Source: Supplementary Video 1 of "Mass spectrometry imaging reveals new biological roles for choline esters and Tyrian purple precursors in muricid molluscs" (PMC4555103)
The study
The authors map small secondary metabolites (brominated indoles and the choline ester murexine) in the marine whelk Dicathais orbita, in females across the reproductive cycle and in egg capsules, using mass spectrometry imaging, and test murexine on larvae.

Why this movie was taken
It records the larval motility bioassay. Late-stage larvae taken from egg capsules are held in wells of a 24-well plate in artificial seawater. Seawater is pipetted onto them first, to check their response to an external stimulus; then murexine purified from hypobranchial glands is added slowly, in two amounts, at 50 mg/L (50 ppm). Clips of about 30 s were taken at 0, 5, 10, 20, 30 and 60 min; movement by beating cilia was scored as swimming. Plain colour imaging, no fluorescent marker; single view. The opening shot appears to be a whole egg capsule (unlabelled); the later view is a well of larvae. The file seems to join several clips and repeats many frames; which frame belongs to which time is not known. No scale is given.

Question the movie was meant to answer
Does murexine affect the swimming activity of the larvae, and if so how does this change over the hour?

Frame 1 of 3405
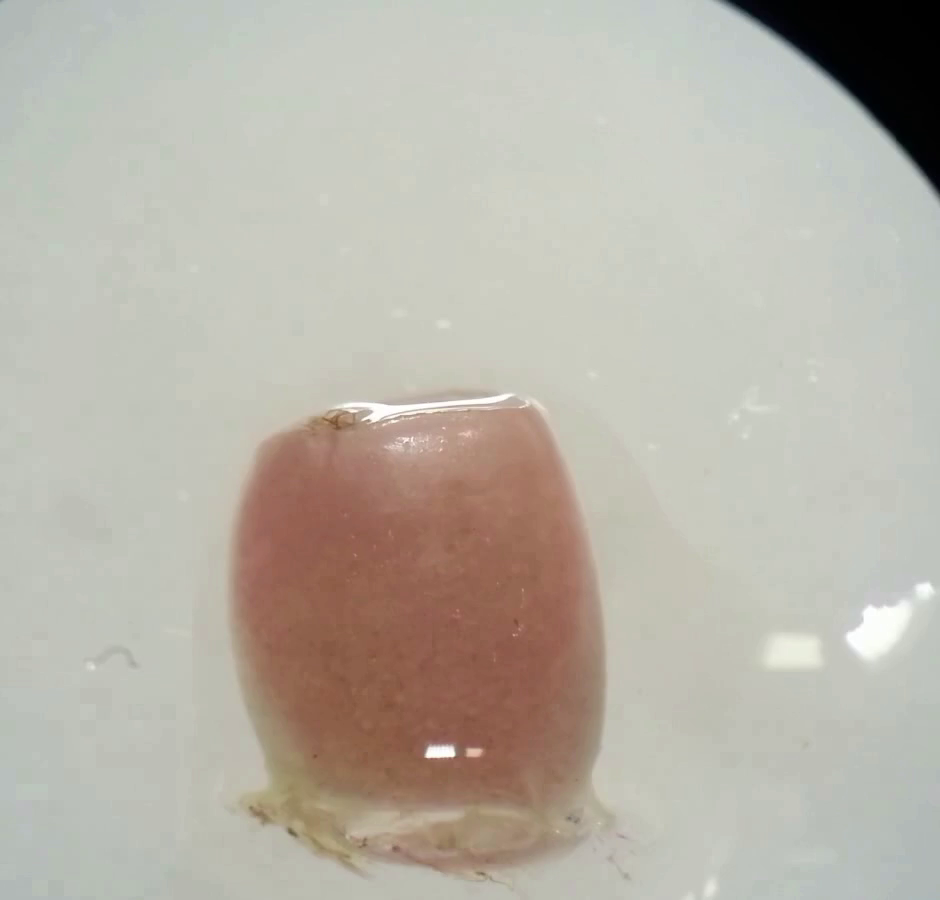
A female *Dicathais orbita* packs her embryos into tough-walled capsules glued to rock by a basal plate, with an apical plug through which larvae eventually hatch. This capsule, apparently detached for study, still has torn attachment material at its base and looks intact and full. Fine, densely packed grains fill nearly the whole pink-tinted chamber, leaving a clearer rim of wall toward the base. The grains are probably embryos or larvae, but individuals cannot be resolved, so their stage and any ciliary beating cannot be judged. The tint may come partly from brominated indole derivatives, since oxidation or light converts the capsule's precursors to purple pigments. In this species viable egg masses are usually yellow and pink or purple ones are typically inviable (PMC3705410), so colour raises a doubt about this brood that only movement can settle.

Inside, embryos develop into veligers, which swim by beating the cilia on the lobes of the velum. In mollusc larvae nerves can speed, slow or arrest this beat, and muscles retract the velum; acetylcholine generally slows or arrests the cilia (PMC7017327). Murexine, a choline ester from the hypobranchial gland, acts on nicotinic acetylcholine receptors and blocks neuromuscular transmission in vertebrates (PMC3705410). It might therefore quiet larvae by acting on velar muscle or on neural control of the cilia. The assay tests whether it suppresses swimming and whether swimming recovers, after seawater alone checks the response to pipetting. No larvae are visibly free yet, so this frame gives no motility baseline.

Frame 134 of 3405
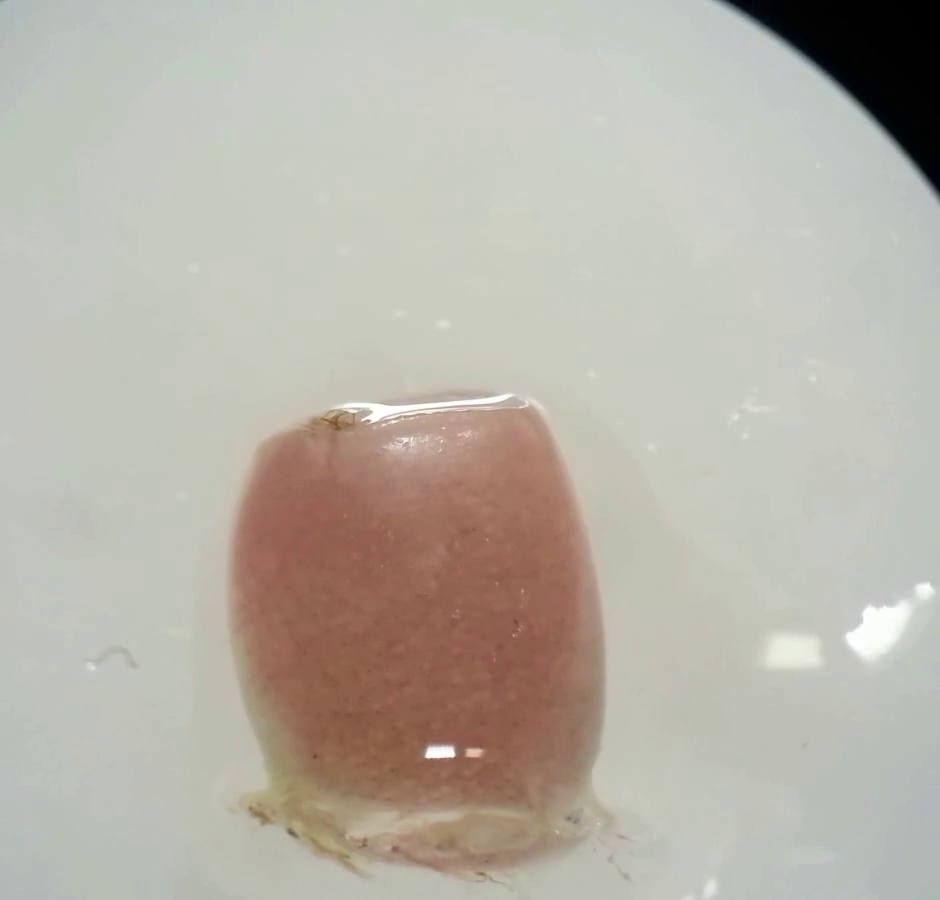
The brood is alive and moving inside a capsule that stays closed. The wall holds its shape, the apical end shows no opening, no larvae escape into the surrounding water, and the tint stays steady, so there is no visible sign of further pigment formation over this short stretch.

Within the chamber the pale grains keep changing places: over much of the interior, and clearly near the base, their pattern is lost within about 24 frames, while marks on the wall and the attachment fibres stay fixed. Late-stage veligers turning and jostling in the capsule fluid as their velar cilia beat would do this, so despite its pink tint this capsule probably holds live larvae. Single grains are too small to follow, and fluid stirred by some larvae could carry others along, so this shows motion in the brood and not how many animals drive it. The capsule view still gives no measure of swimming and no test of murexine.

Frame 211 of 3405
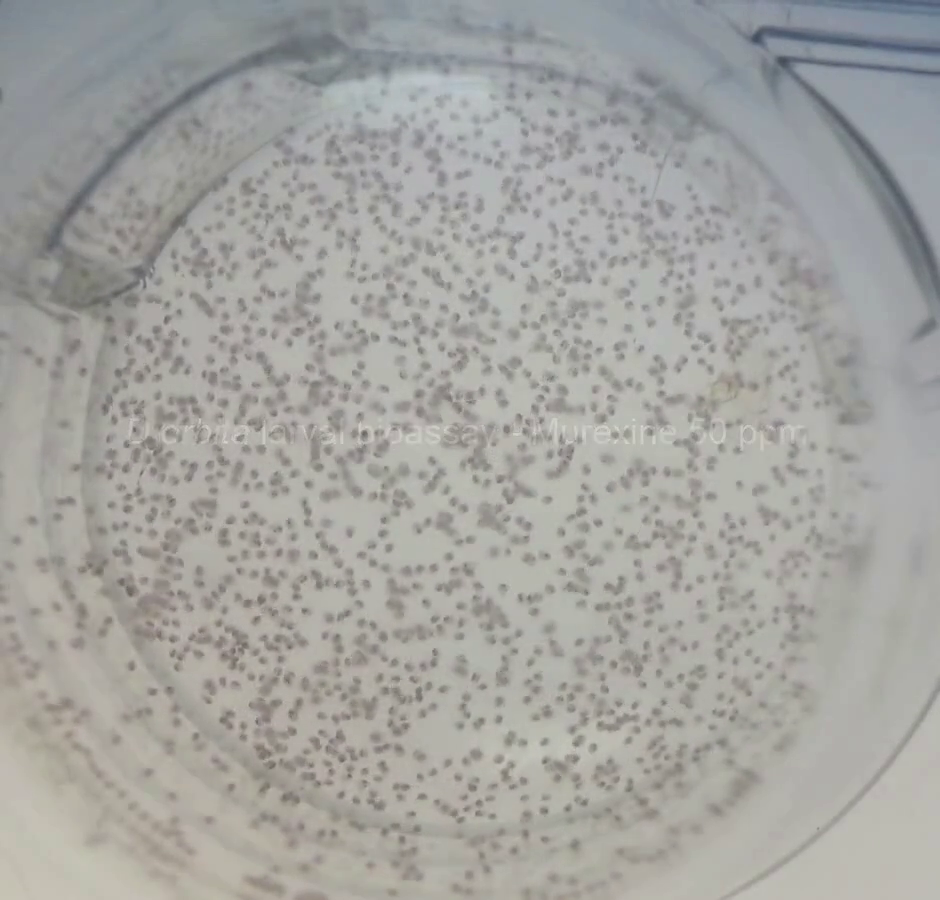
The larvae are now out of their capsule and swimming freely in a well of seawater. The cut between scenes skips their release, so this was removal for the assay rather than observed hatching. More than a thousand small, compact, separate bodies are visible, which supports the earlier reading that the packed grains were individual offspring, although it need not be the same capsule.

As the scene fades in, most larvae have already left their places within six frames; only about a fifth still have a body where one was, and some of those matches are chance. Some look crisp while others are pale and smeared, alone or in overlapping groups, as expected of animals at different depths held up by velar cilia. No pipette is in view, so currents from an addition are not an obvious cause, though unseen handling could leave some drift. The velum is too small to resolve.

The title names murexine at 50 ppm without saying it has been added. Since seawater is pipetted first, this is probably the untreated baseline.

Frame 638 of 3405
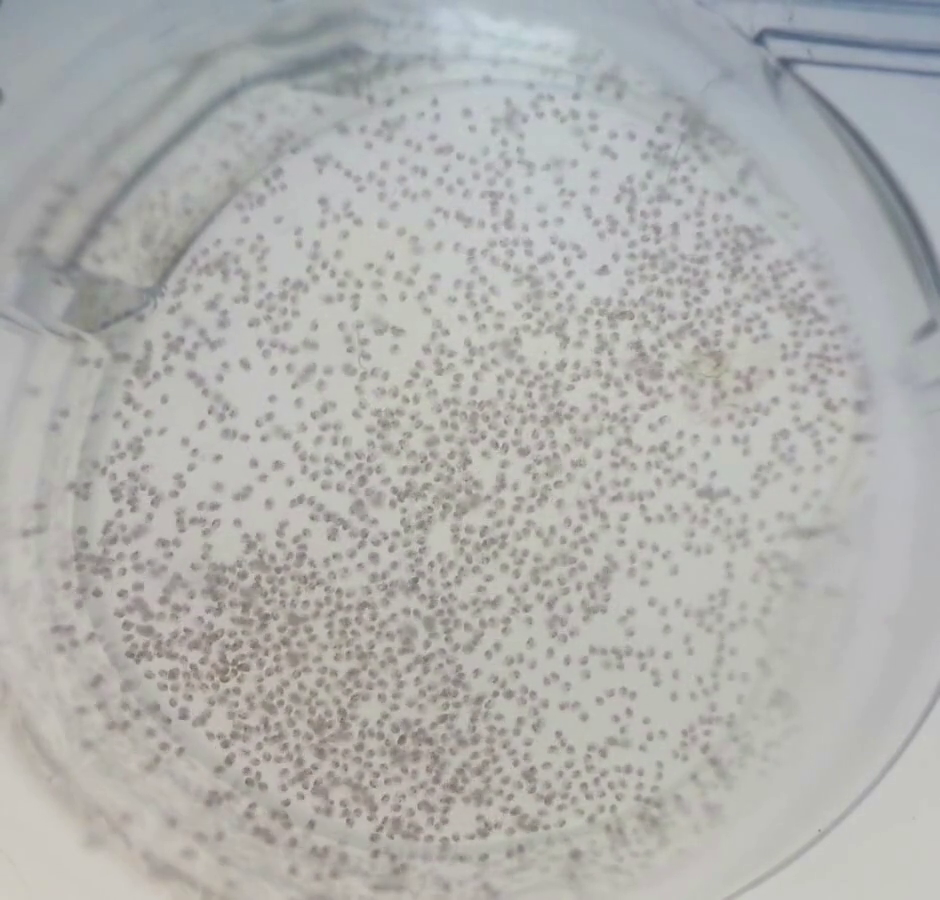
The larvae go on swimming after the first pipetting but slow abruptly after the second. The first jet clears the near side of the well and crowds them opposite; with the pipette gone they repopulate the gap, and they remain as restless as before it, with only about 15–17% holding position over six frames right up to the next addition. Neighbours go different ways with no shared current, so velar cilia and not residual swirl must be doing most of this. This is probably the seawater control, and it shows that pipetting by itself does not quiet them.

The second addition pushes out tinted liquid and a large air bubble, dragging larvae into streaks across the well, so this is probably the murexine, though nothing labels it. Despite that stronger stirring, about half the larvae are holding position almost as soon as the pipette leaves. They also look uniformly sharp, as if many had sunk toward one plane. That fits early murexine action on cholinergic control of the velum or its cilia. The bubble and a harder jet could have startled larvae into withdrawing, so the cause is inferred, but the change itself is clear. The other half are still moving.

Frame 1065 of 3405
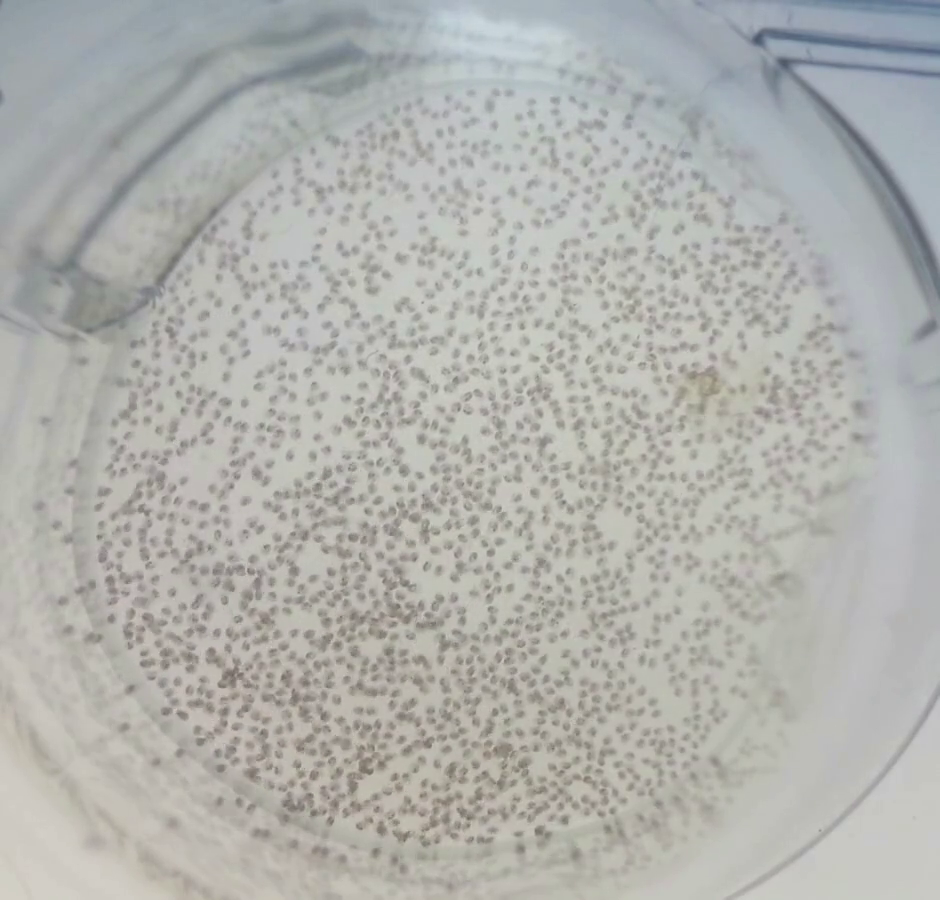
The larvae stay slower than before the second addition, but the quieting is only partial and briefly eases. The share holding position over six frames dips from about half to about 40% in mid-interval and ends near 45%, still well above the 15–20% seen in untreated larvae. The remaining movers keep rearranging, so the dense crowd steadily loosens and the sparse areas beside it fill, with spacing becoming more even.

The effect is uneven. Larvae away from the crowd are quieter, about half of them keeping place, while only about a third of those in the crowd do. Movement is piecemeal with no shared stream, so velar cilia probably still drive it rather than residual swirl. Most bodies are sharp, as if gathered near one depth, and the pale clump near the opposite wall barely shifts and may simply rest on the bottom.

If the addition was murexine, it may be mixing unevenly or still reaching its receptors. Cilia can keep beating without moment-to-moment nervous drive in other gastropods, so a cholinergic effect could be partial or delayed.

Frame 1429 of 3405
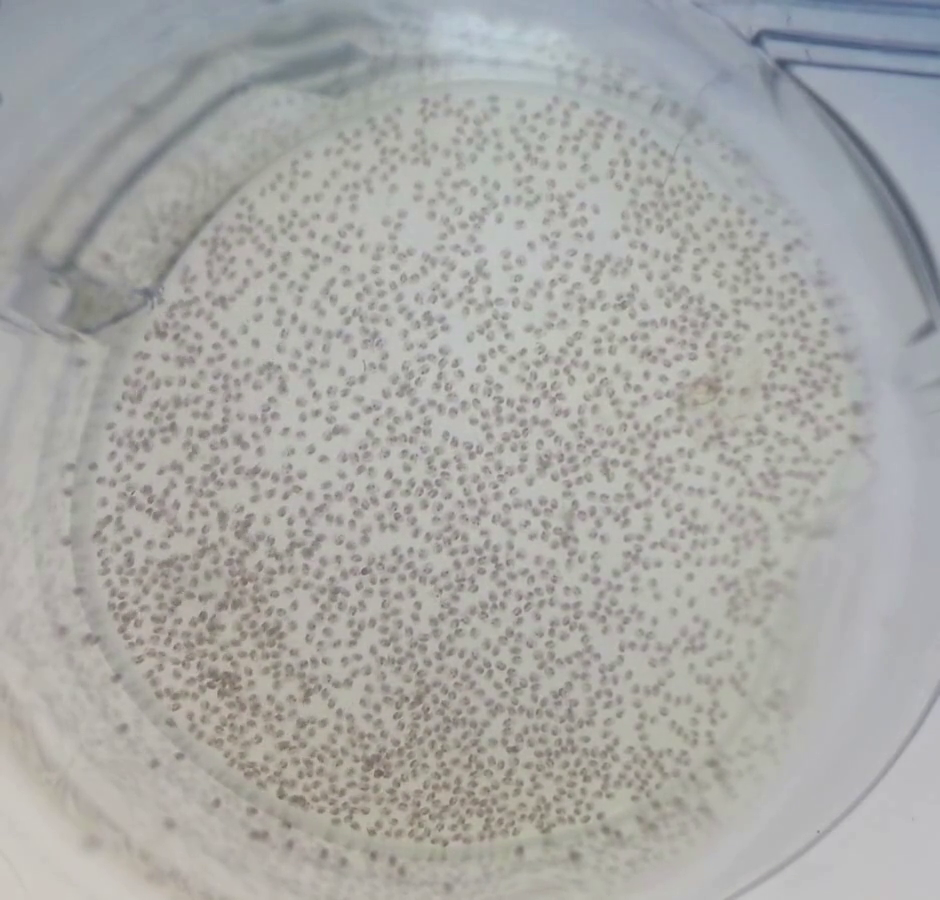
The larvae are now being quieted steadily across the well, with no further pipetting. The share holding position over six frames rises from about 60% to 80% through the interval, so most have stopped or nearly stopped where they were once almost all in motion. The change spreads unevenly: on the side away from the crowd over 90% now keep their places, while in the crowd only about half do.

Earlier movement has already filled the sparse side and evened the spacing, and it is those positions that are now being held. Larvae in the crowd still change neighbours from moment to moment, as expected if their velar cilia keep beating, although slow circulation could contribute. A few tight knots near the wall hold their places; some were already there at the previous note, so animals damaged during removal are as plausible as drug-sensitive ones.

Before this addition the larvae showed no such decline after seawater. If it was murexine, the course fits a drug taking hold progressively on cholinergic control of velar muscle or cilia, reaching some parts of the well or some animals later. Spontaneous settling cannot be excluded without an untreated well filmed as long.

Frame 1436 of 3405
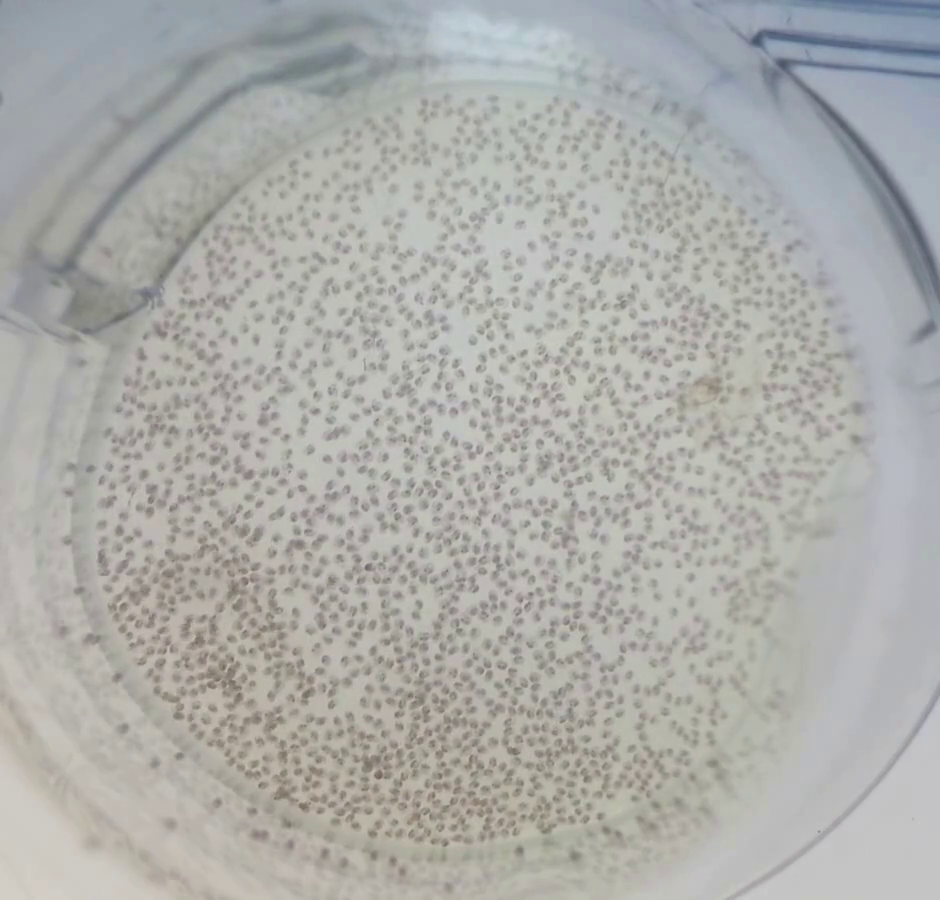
The larvae do not visibly change over this very short interval, which catches the well part-way through quieting. Roughly a third to a half of those in the crowd still shuffle, opening some gaps and closing others, while nearly all on the opposite side keep the same neighbours and gaps. The movers probably still beat their velar cilia, since steady drift would carry neighbours along together, though small eddies could contribute.

The tight knots near the wall keep their places as looser neighbours rearrange, so these animals are settled or stuck together. Too little time passes to judge whether the still majority are arrested, resting or hovering, and there is no new pipetting.

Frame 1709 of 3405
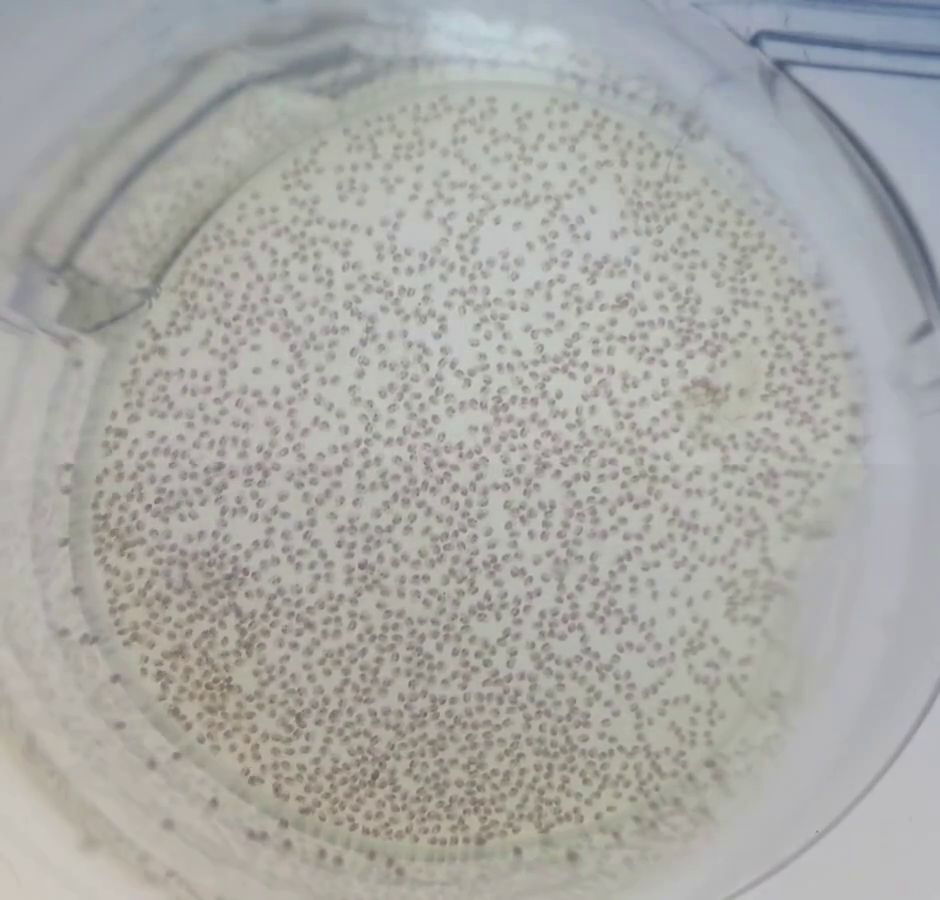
The larvae are nearly all quiet by the end of this stretch, and stillness is now spreading into the crowd. The share holding position over six frames climbs from under 90% to about 93% in the well as a whole, and from about two thirds to over four fifths within the crowd; on the far side it is practically everyone. That is why the population has stopped spreading.

The larvae still moving lie mostly in the part of the crowd nearest the wall, where a thin pocket opens and fills again. They probably still beat their velar cilia, although weak circulation remains possible. At least one tight knot stays in place throughout. Tinted water also collects along this wall, so slow movement of that fluid could shift some animals.

If murexine is present, this is close to population-wide suppression of swimming. The larvae remain evenly spaced and compact, which fits a withdrawn velum or stopped cilia on the bottom, but paralysis cannot be told from death without seeing whether they move again.

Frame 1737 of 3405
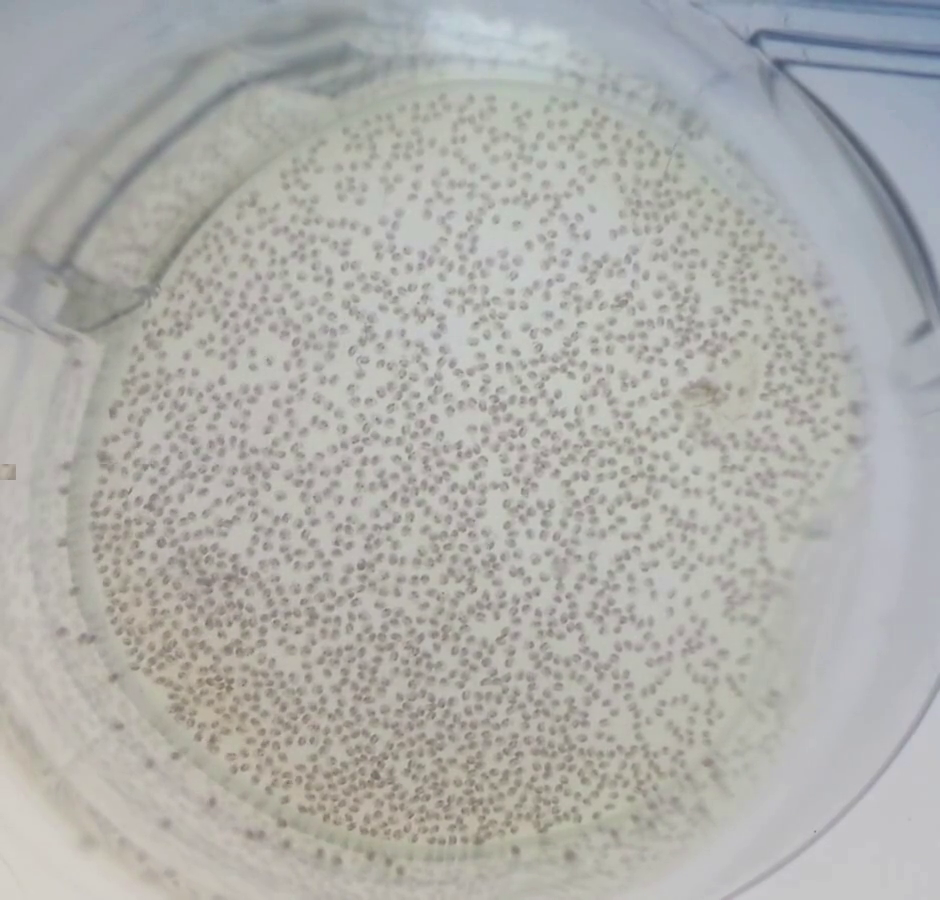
The larvae remain quiet almost everywhere, and the few still moving are mainly those crowded along the wall. The whole view jolts slightly as this stretch begins, but the larvae keep their arrangement relative to one another, so this is the camera or plate and not a response. Once it settles, about 96% hold position over six frames.

In the crowd some neighbours rearrange and a small bare patch opens against the wall, while a tight knot keeps its place. Velar cilia probably drive this local shuffling, but slow circulation along the wall could too. In the middle of the well most larvae keep the same neighbours around the same gaps, as expected of animals resting on the bottom with the velum slowed or retracted.

The interval is short, but it continues the steady loss of movement since the tinted addition rather than standing alone. That favours murexine acting on velar control, although dosing is unlabelled.

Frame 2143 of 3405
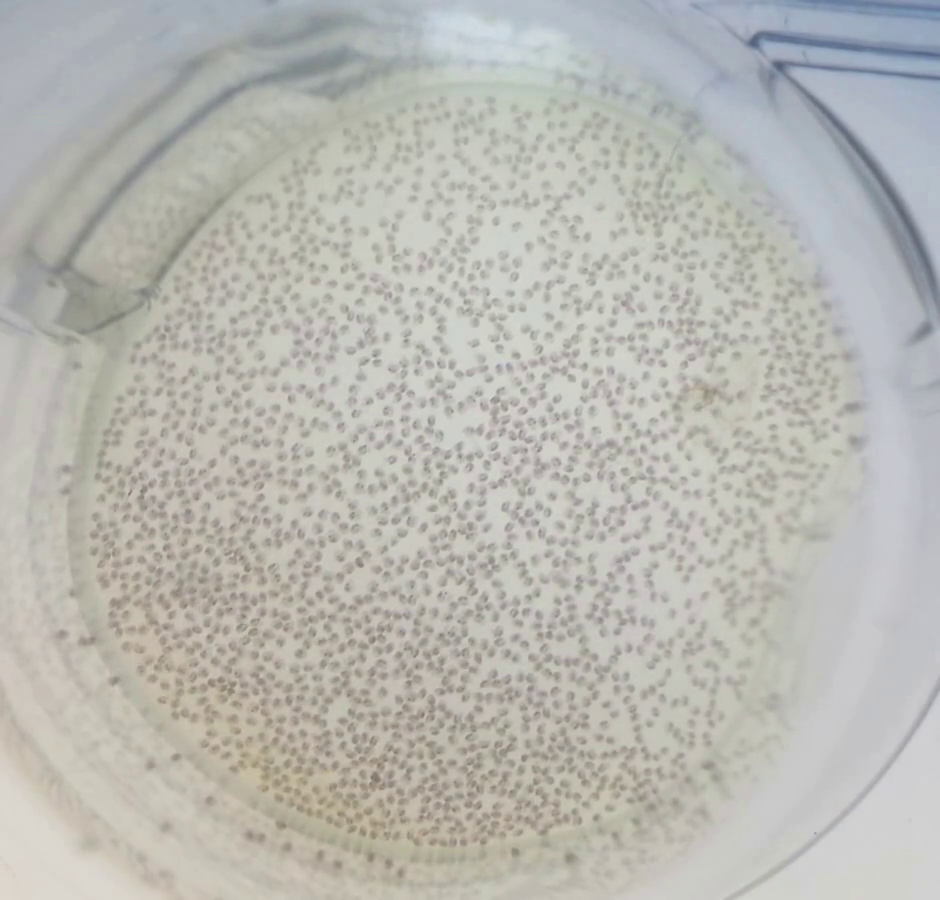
The larvae have almost stopped, and even the crowd along the wall is now slowing. Across the well about 97–98% hold position over six frames, and the crowd rises from about 94% to match the rest. Over the whole interval many in the middle and on the far side keep the same neighbours around the same gaps, where before the tinted addition the entire pattern was lost within six frames.

Some slow movement remains. Along the wall small bare patches open and refill and the crowd loosens slightly, and a few larvae elsewhere creep to new places, while at least two tight knots hold still. Some may still beat their velar cilia weakly; tinted water drifting along this wall could also shift inactive animals.

The pattern fits near-complete loss of swimming, most simply through murexine acting on cholinergic receptors that control velar muscle or cilia, with the velum withdrawn or its cilia slowed. The gradual onset after one addition, and its absence after seawater, make a spontaneous pause less likely but do not exclude it, and paralysis cannot yet be separated from death.

